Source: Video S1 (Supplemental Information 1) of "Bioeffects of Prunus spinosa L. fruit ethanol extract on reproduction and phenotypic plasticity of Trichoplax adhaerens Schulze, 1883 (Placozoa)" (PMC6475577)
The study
The authors keep laboratory cultures of the placozoan Trichoplax adhaerens ("Grell" clone), a small marine animal without organs, fed on thawed Chlorella salina algae. They compare untreated cultures, cultures with 0.7% ethanol, and cultures with blackthorn (Prunus spinosa) fruit extract at 40 µg/mL plus 0.7% ethanol, over 46 days, looking at reproduction, body form and behaviour.

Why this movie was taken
It records the feeding behaviour of one living animal from the extract plus ethanol group. It is a single light-microscope view with no panels and no fluorescent marker; the frames show part of the animal and its edge on the right and open medium on the left. The methods describe living animals put on a slide and filmed with a time-lapse video camera at the end of the experiment; that this clip was made that way is likely but not stated. Magnification, frame interval and scale are not given.

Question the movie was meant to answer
How does a living treated animal behave, and what, if anything, moves at its margin?

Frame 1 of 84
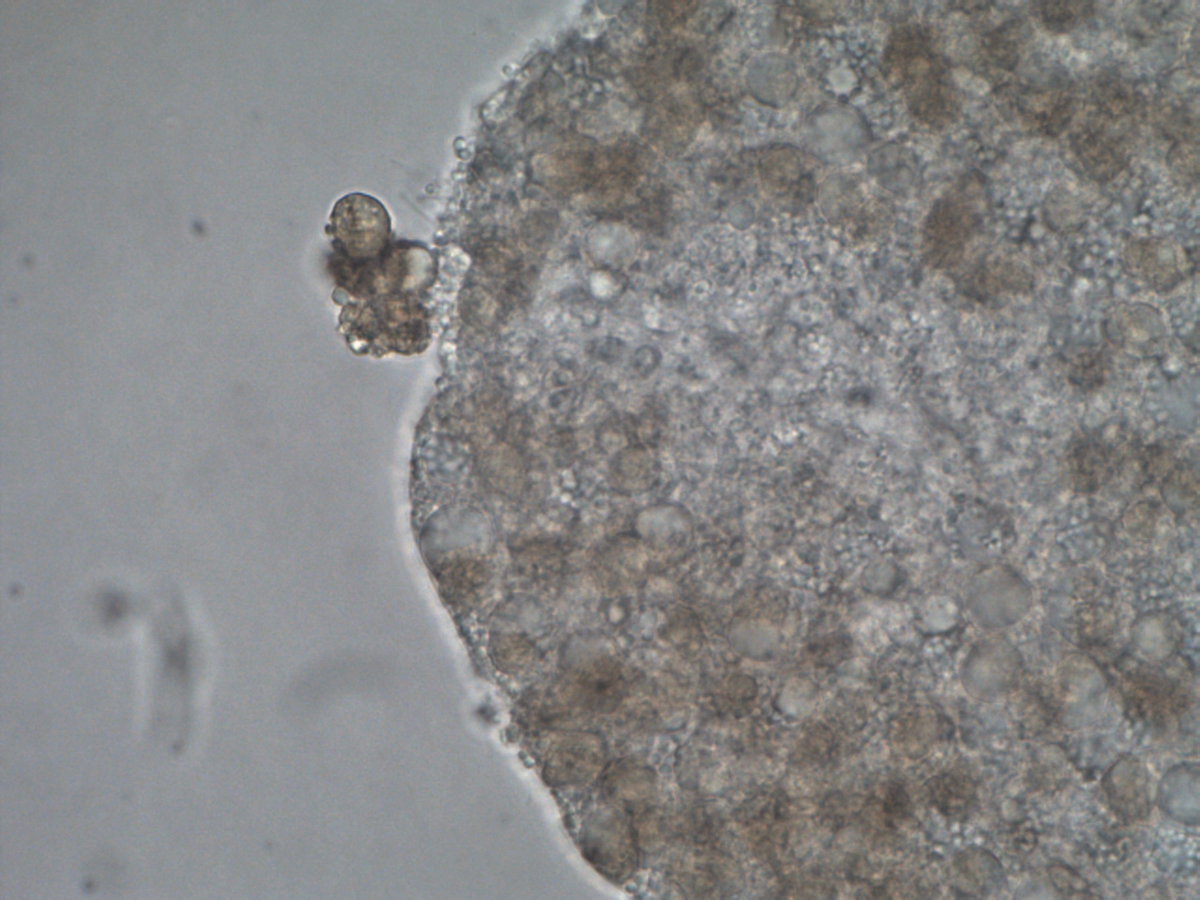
Trichoplax is a flat animal without mouth, gut, muscles or nerves. From other work, a thin ciliated upper epithelium and a thicker lower one enclose a layer of branching fiber cells. Beating cilia on the lower side carry it over the substrate; over algae the cilia stop and the animal pauses, lower-epithelial cells secrete material that lyses the algae, and the products are absorbed beneath the body (PMC4558020), while peptide-secreting cells help coordinate the pause. The clip asks whether an animal kept in extract plus ethanol still shows such activity, and what its margin does.

At this moment the animal is a continuous, densely packed sheet with an unbroken edge, so the tissue looks coherent. Brown patches scattered through it are probably ingested algal material or pigmented inclusions, perhaps in fiber cells. The larger clear spheres could be the big, uniform vacuoles that fiber cells also carry (PMC8639732). Lipid-rich "shiny spheres" of the upper epithelium are less likely, because that epithelium was described without such cells in the Grell strain (PMC4558020). Small rounded cells or vesicles bead part of the rim. A clump of granular, brownish spheres sits against it: algae, or cells the animal has shed. Hair-thin lines just above the clump could be cilia. One still cannot show beating, gliding or feeding, nor, without a control, an effect of the extract.

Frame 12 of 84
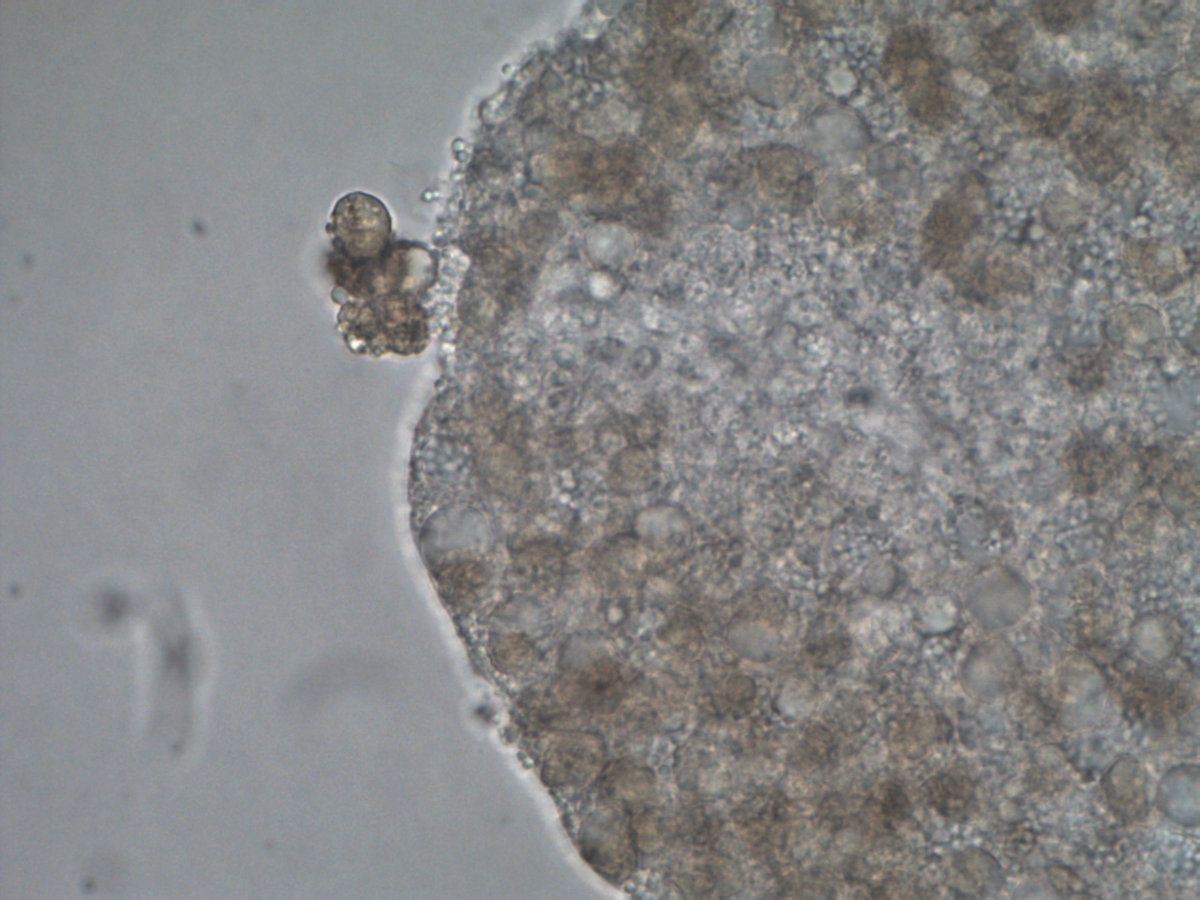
The animal is holding its position while fine structures at its rim change. The outline, the brown patches and the large spheres keep their places to within about 2% of a large sphere's diameter, so it neither glides nor visibly changes shape. The clump of granular spheres also remains against the edge, neither drawn under the body nor carried away.

The focal plane is steady, so changes in the hair-thin processes come from the processes themselves. One above the clump keeps nearly the same angle throughout, another beside the clump's top sphere fades away, and a third farther along the rim comes into view for about eight frames and is then gone. These are probably cilia of marginal cells that bend or swing out of the plane now and then, rather than cilia caught at a new angle in every frame as vigorous beating might give; with the frame interval unknown, no beat rate follows. Beside them, a tiny bead or pair of beads shifts slightly and now stands out just beyond the rim, probably a loosely held cell or vesicle.

In other work the cilia stop beating during a feeding pause (PMC4558020), so a still body with mostly still processes would suit one. A coverslip could equally hold the animal, those observations concern cilia of the lower surface, and no algal lysis is visible here.

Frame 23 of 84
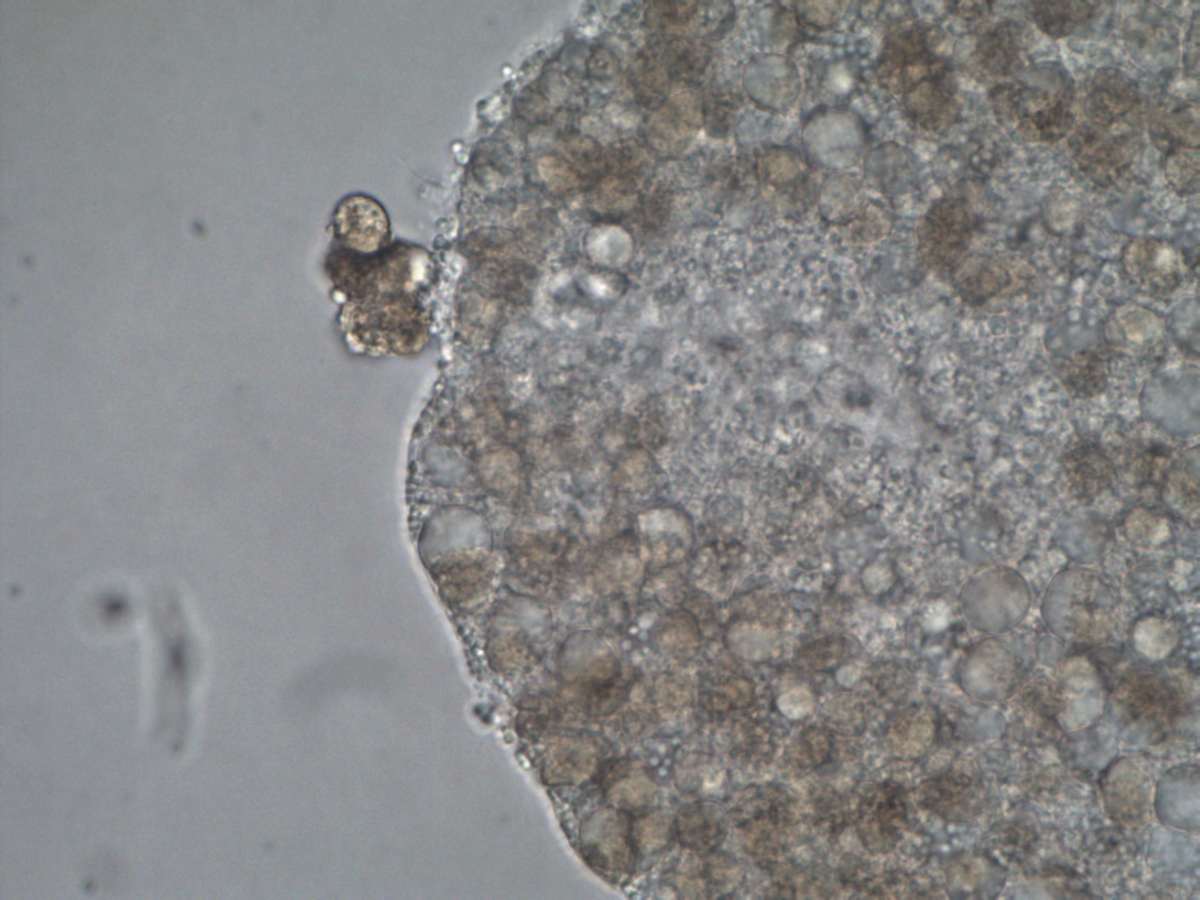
The animal is still staying put, with its margin unbroken and the clump still resting against it, so no gliding, engulfment or tissue loss happens here. Spheres sharpen gradually across the whole body, and the clump changes with them, so this is a shift in focal plane rather than swelling or newly formed vesicles.

The new plane shows how the tissue is packed. Much of the brown material resolves into rounded, granular bodies among clear spheres, which suits discrete storage or digestive inclusions better than a diffuse stain. Near the rim a clear sphere abuts or overlaps a brown granular mass. The paler central region has few such bodies and a fine-grained texture, probably small epithelial cells, so the inclusions are unevenly distributed.

A hair-thin process still leaves the rim above the clump, consistent with a marginal cilium. It and the bead beside it soften and alter as the focal plane moves, so their change over this interval says little about ciliary beating.

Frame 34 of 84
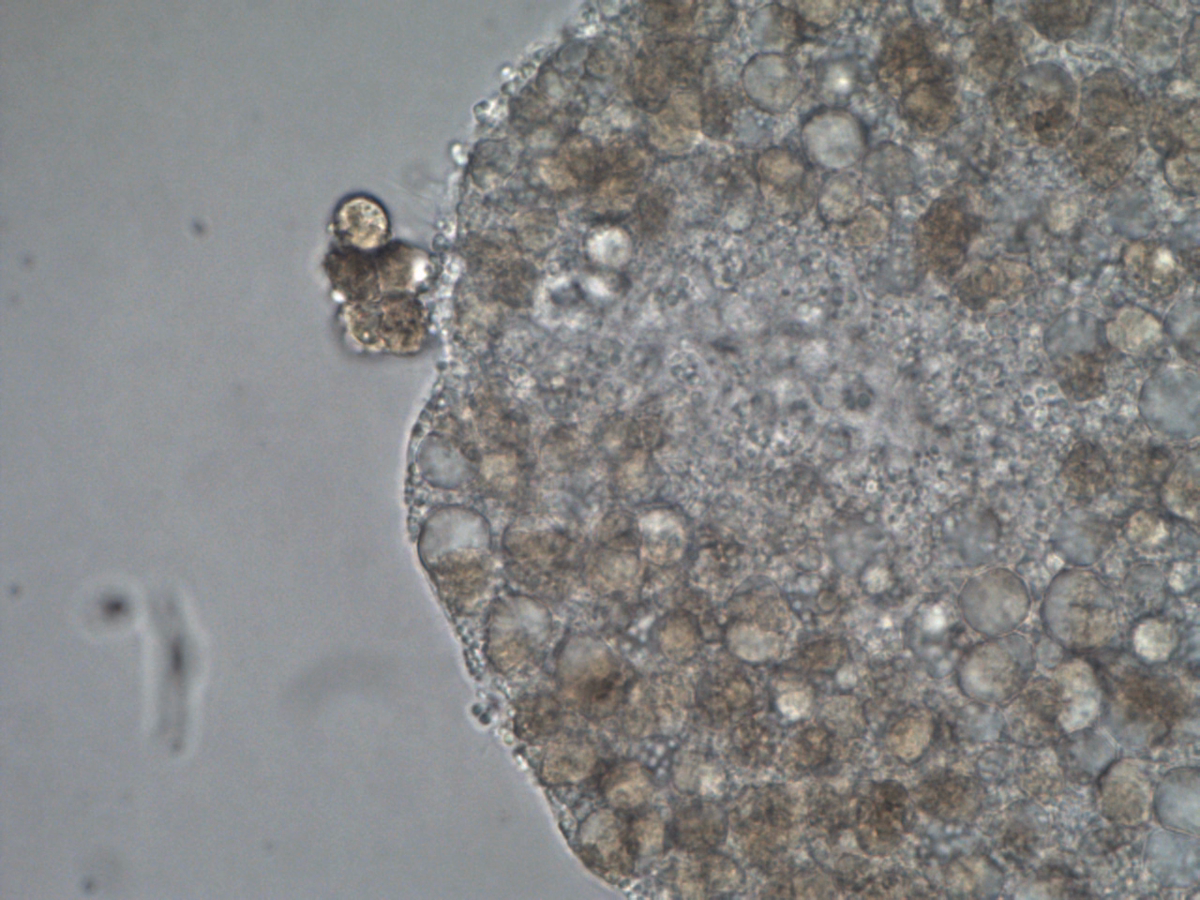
The animal stays at rest, with its outline, inclusions and adhering clump all in place, so there is still no gliding, engulfment or visible lysis. Most of the change comes late, as another focal shift sharpens spheres across the whole body and the clump together.

That plane refines the picture of storage. Several bodies near the rim now seem to hold clear and brown granular material within one rounded outline, as if part-filled. These may be compartments where pigmented residue lies beside fluid or lipid, though two bodies stacked in depth would look similar.

The clump resolves into a handful of separate granular spheres, close in size and texture to the brown bodies inside the animal. This leans me toward shed cells or expelled inclusions over fresh algae, but no release has been seen.

Hair-thin processes still project above the clump, so the marginal cilia probably persist; their beating remains unproven here.

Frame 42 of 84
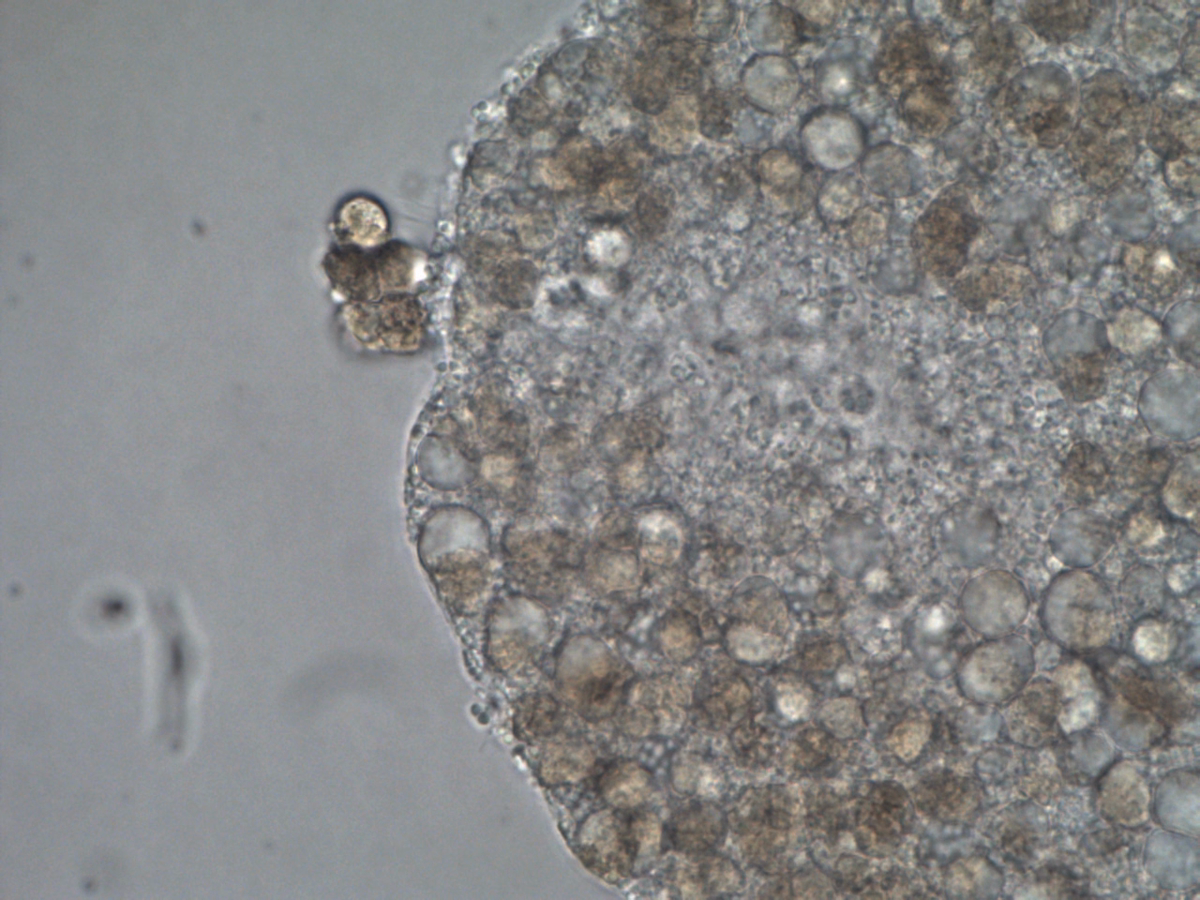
The animal remains parked with its margin intact and the clump attached, so it neither glides nor takes anything in here. The hair-thin processes above the clump now show mainly as a lower, roughly parallel set running from the rim toward its top sphere. That set came into view early in the interval, together with a focal shift, so different processes may simply lie in this plane. Once the focus steadied, they held almost the same angle and place frame after frame. If they are cilia, they are barely moving at the pace of these frames, which would suit stiff or arrested cilia, although the unknown frame interval leaves this open. A blurred body lies just beyond the rim beside them and keeps its place as well, so it looks like an out-of-focus particle near the margin rather than one carried past.

Inside, inclusions keep their neighbours and places, so no churning or transport is evident. The large body at the rim keeps its clear and brown portions. Deeper in, one apparently part-filled body now looks more like two overlapping outlines, so some of these pairs are probably stacked rather than single compartments.

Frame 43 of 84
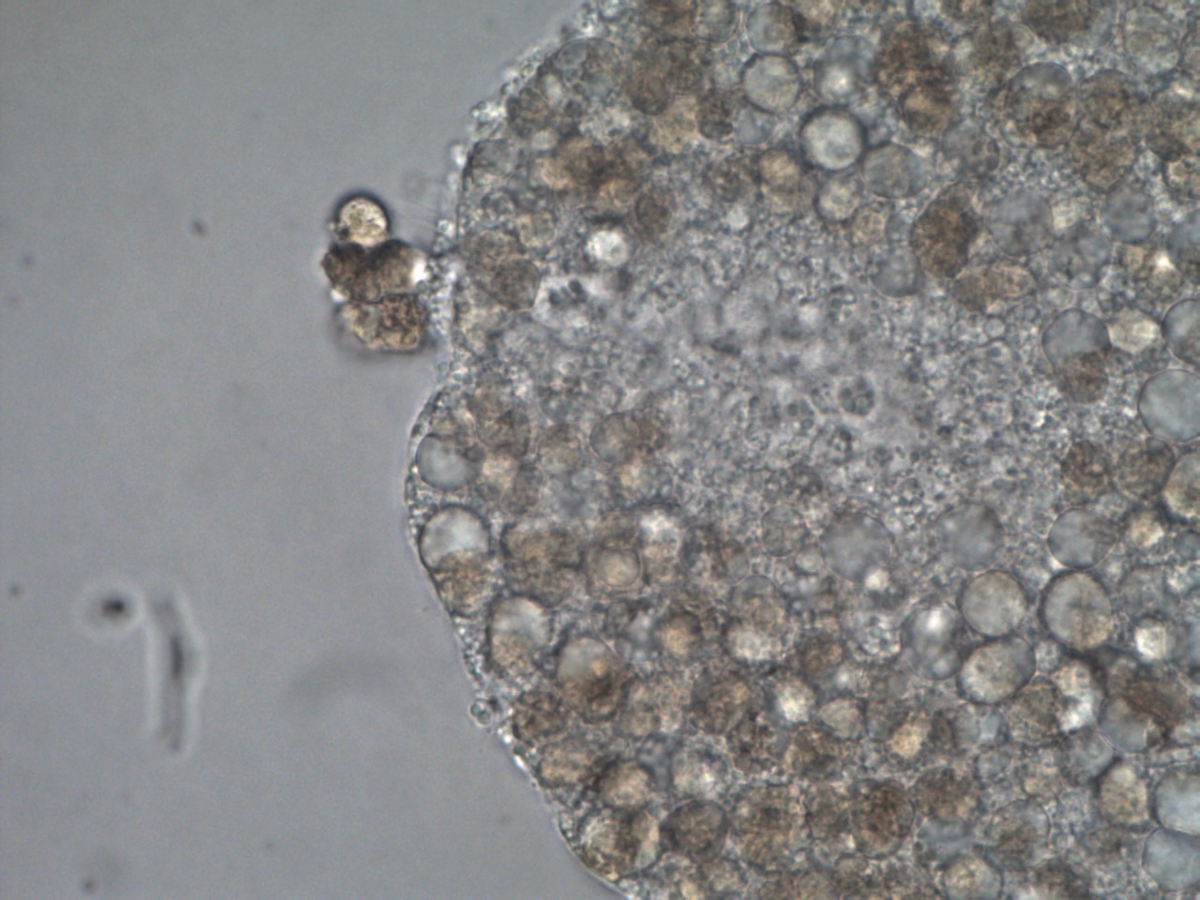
The animal did not visibly move, feed or change shape over this single step: its rim, inclusions and adhering clump all stay where they were. Outlines change together across much of the tissue, more than in any earlier single step, and no sphere clearly swells, merges or splits, so this is an abrupt focal jump rather than cellular rearrangement.

The new plane adds some anatomy. In the pale central region, a few rounded bodies now resolve as clusters of fine dark granules, probably granule-bearing cells, though nothing here identifies their type. Deeper in the animal, two bright spots that looked loosely paired now seem to lie within one rounded outline, perhaps refractile droplets sharing a compartment, or objects stacked in depth. The paired beads on the lower rim, dark until now, show clear centres and distinct boundaries, fitting vesicles or small cells still attached to the margin; the change comes with the focus and is not a change in the beads.

The fine processes above the clump remain faint, so this step adds nothing on ciliary beating.

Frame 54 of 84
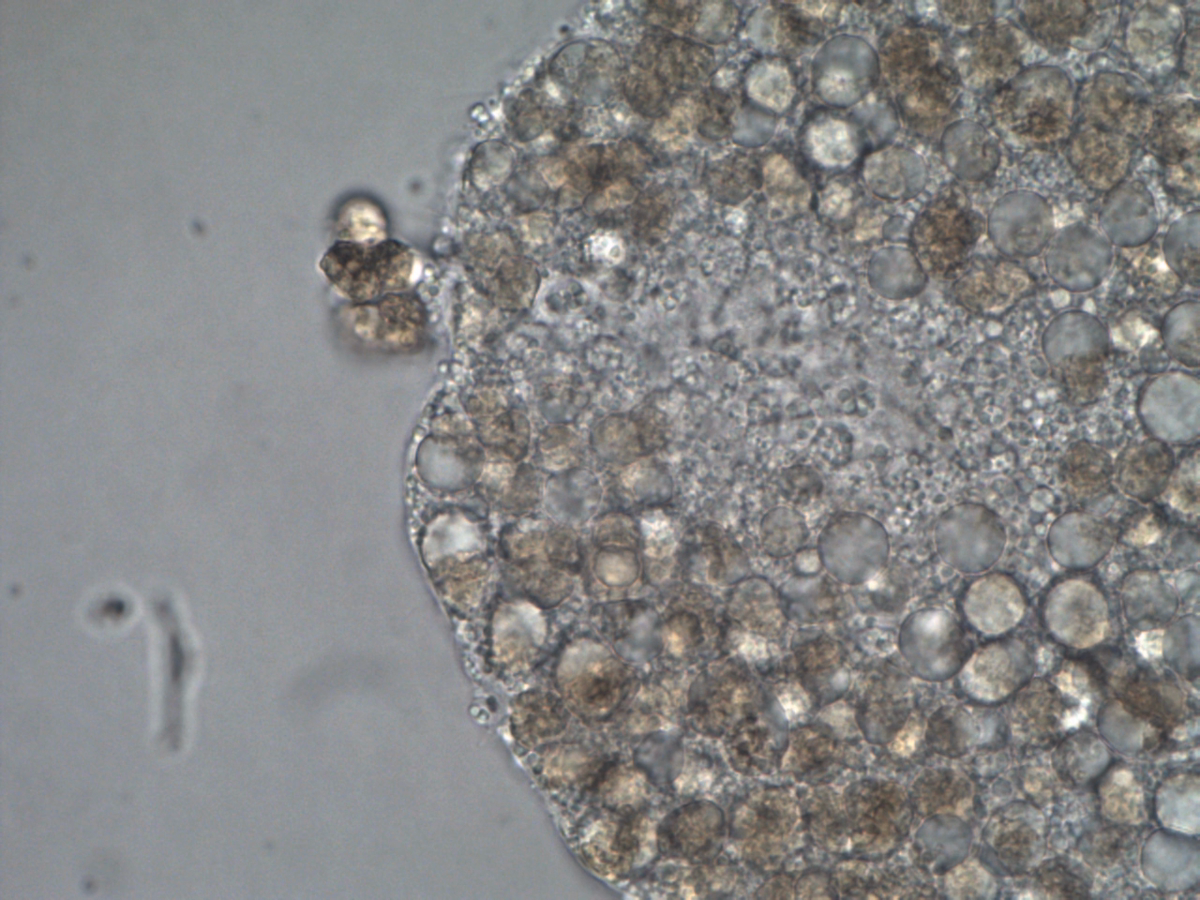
The animal is still at rest, with its margin, inclusions and adhering clump all in place, so gliding, uptake and release remain absent. Many clear spheres around the pale centre gain crisp outlines early in the interval without displacing their neighbours, which means the focal plane has moved and they have not filled. Others nearby were already crisp in earlier planes, so the spheres sit at several depths, as inclusions of the fiber-cell layer might; which face of the animal is toward us is unknown.

Near the clump-bearing rim, a bright patch with dark grains resolves into a rounded, granule-bearing body, probably a single cell or digestive compartment. With the focus then steady, fine grains in part of the pale centre fluctuate a little more than neighbouring tissue. Small granules being jostled or cilia just outside the plane could do this; no organised churning accompanies it.

The blurred body just outside the rim has sharpened into a dark bead in nearly the same place. It wavers there by a fraction of its own width, so it is probably held, perhaps among the cilia, rather than carried past by flow. Fine processes between rim and clump remain faintly visible at much the same angle, giving no sign of beating.

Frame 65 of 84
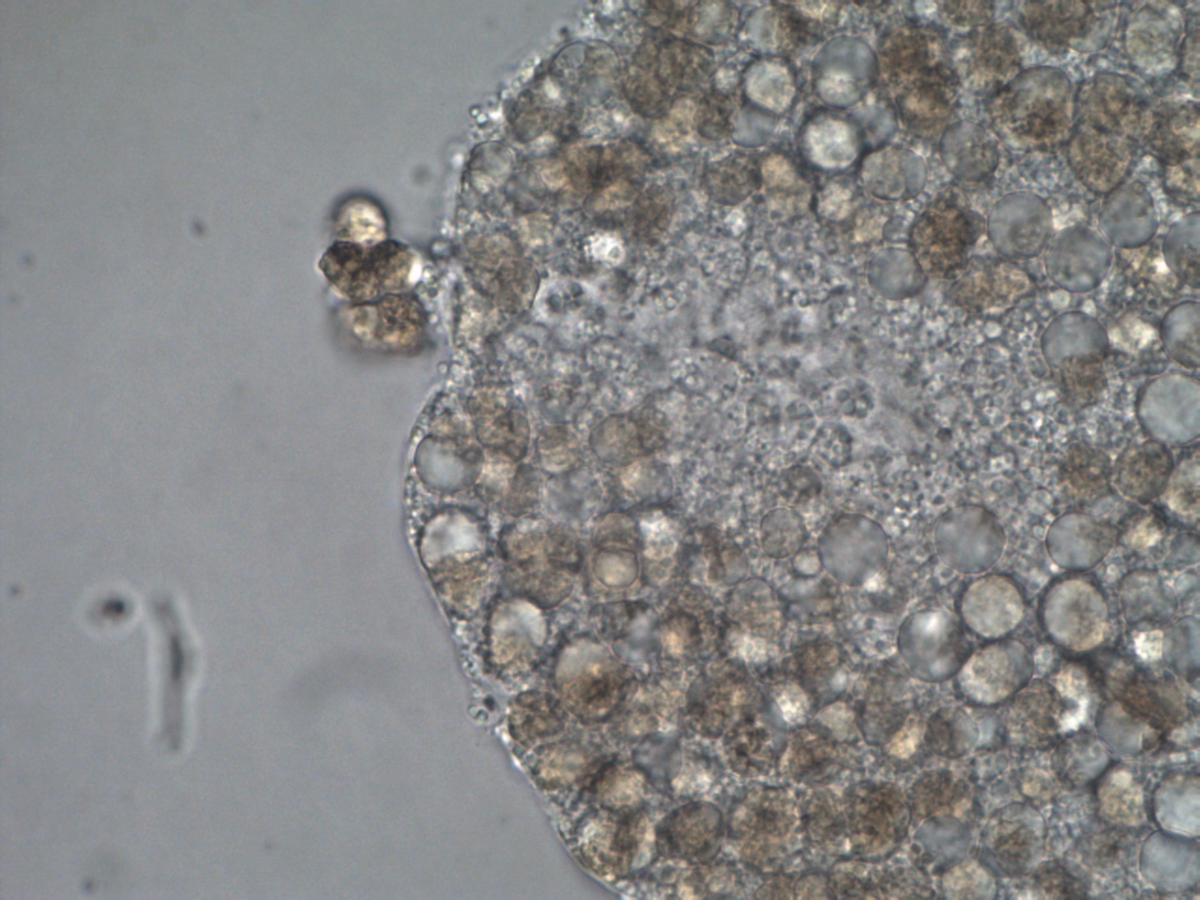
The animal remains parked, with an intact margin and no visible gliding, uptake or release. The large spheres and brown bodies keep their neighbours, and none fills, merges or empties. Fiber cells are reported to contract in other studies, but no contraction visibly reshapes this part of the body. Slight sharpening and softening of outlines again fits a small change in focal depth.

What activity there is stays mainly at the rim. The dark bead above the clump travels about one of its own widths along the margin, away from the clump, while the body and clump hold still. It does so mostly after the focus has steadied, so the displacement is real, and its fading late in the interval suggests that it also shifts in depth. A loosely tethered particle nudged by cilia or local flow would behave this way; Brownian jostling on a tether is also possible. The fine processes beside it are lost to view during the interval. On the lower rim the paired beads look much as before, next to a separate dark body.

A small clear bead still sits where the clump meets the margin, perhaps a vesicle or cell helping to hold it there. Adhesion would explain why the clump stays put.

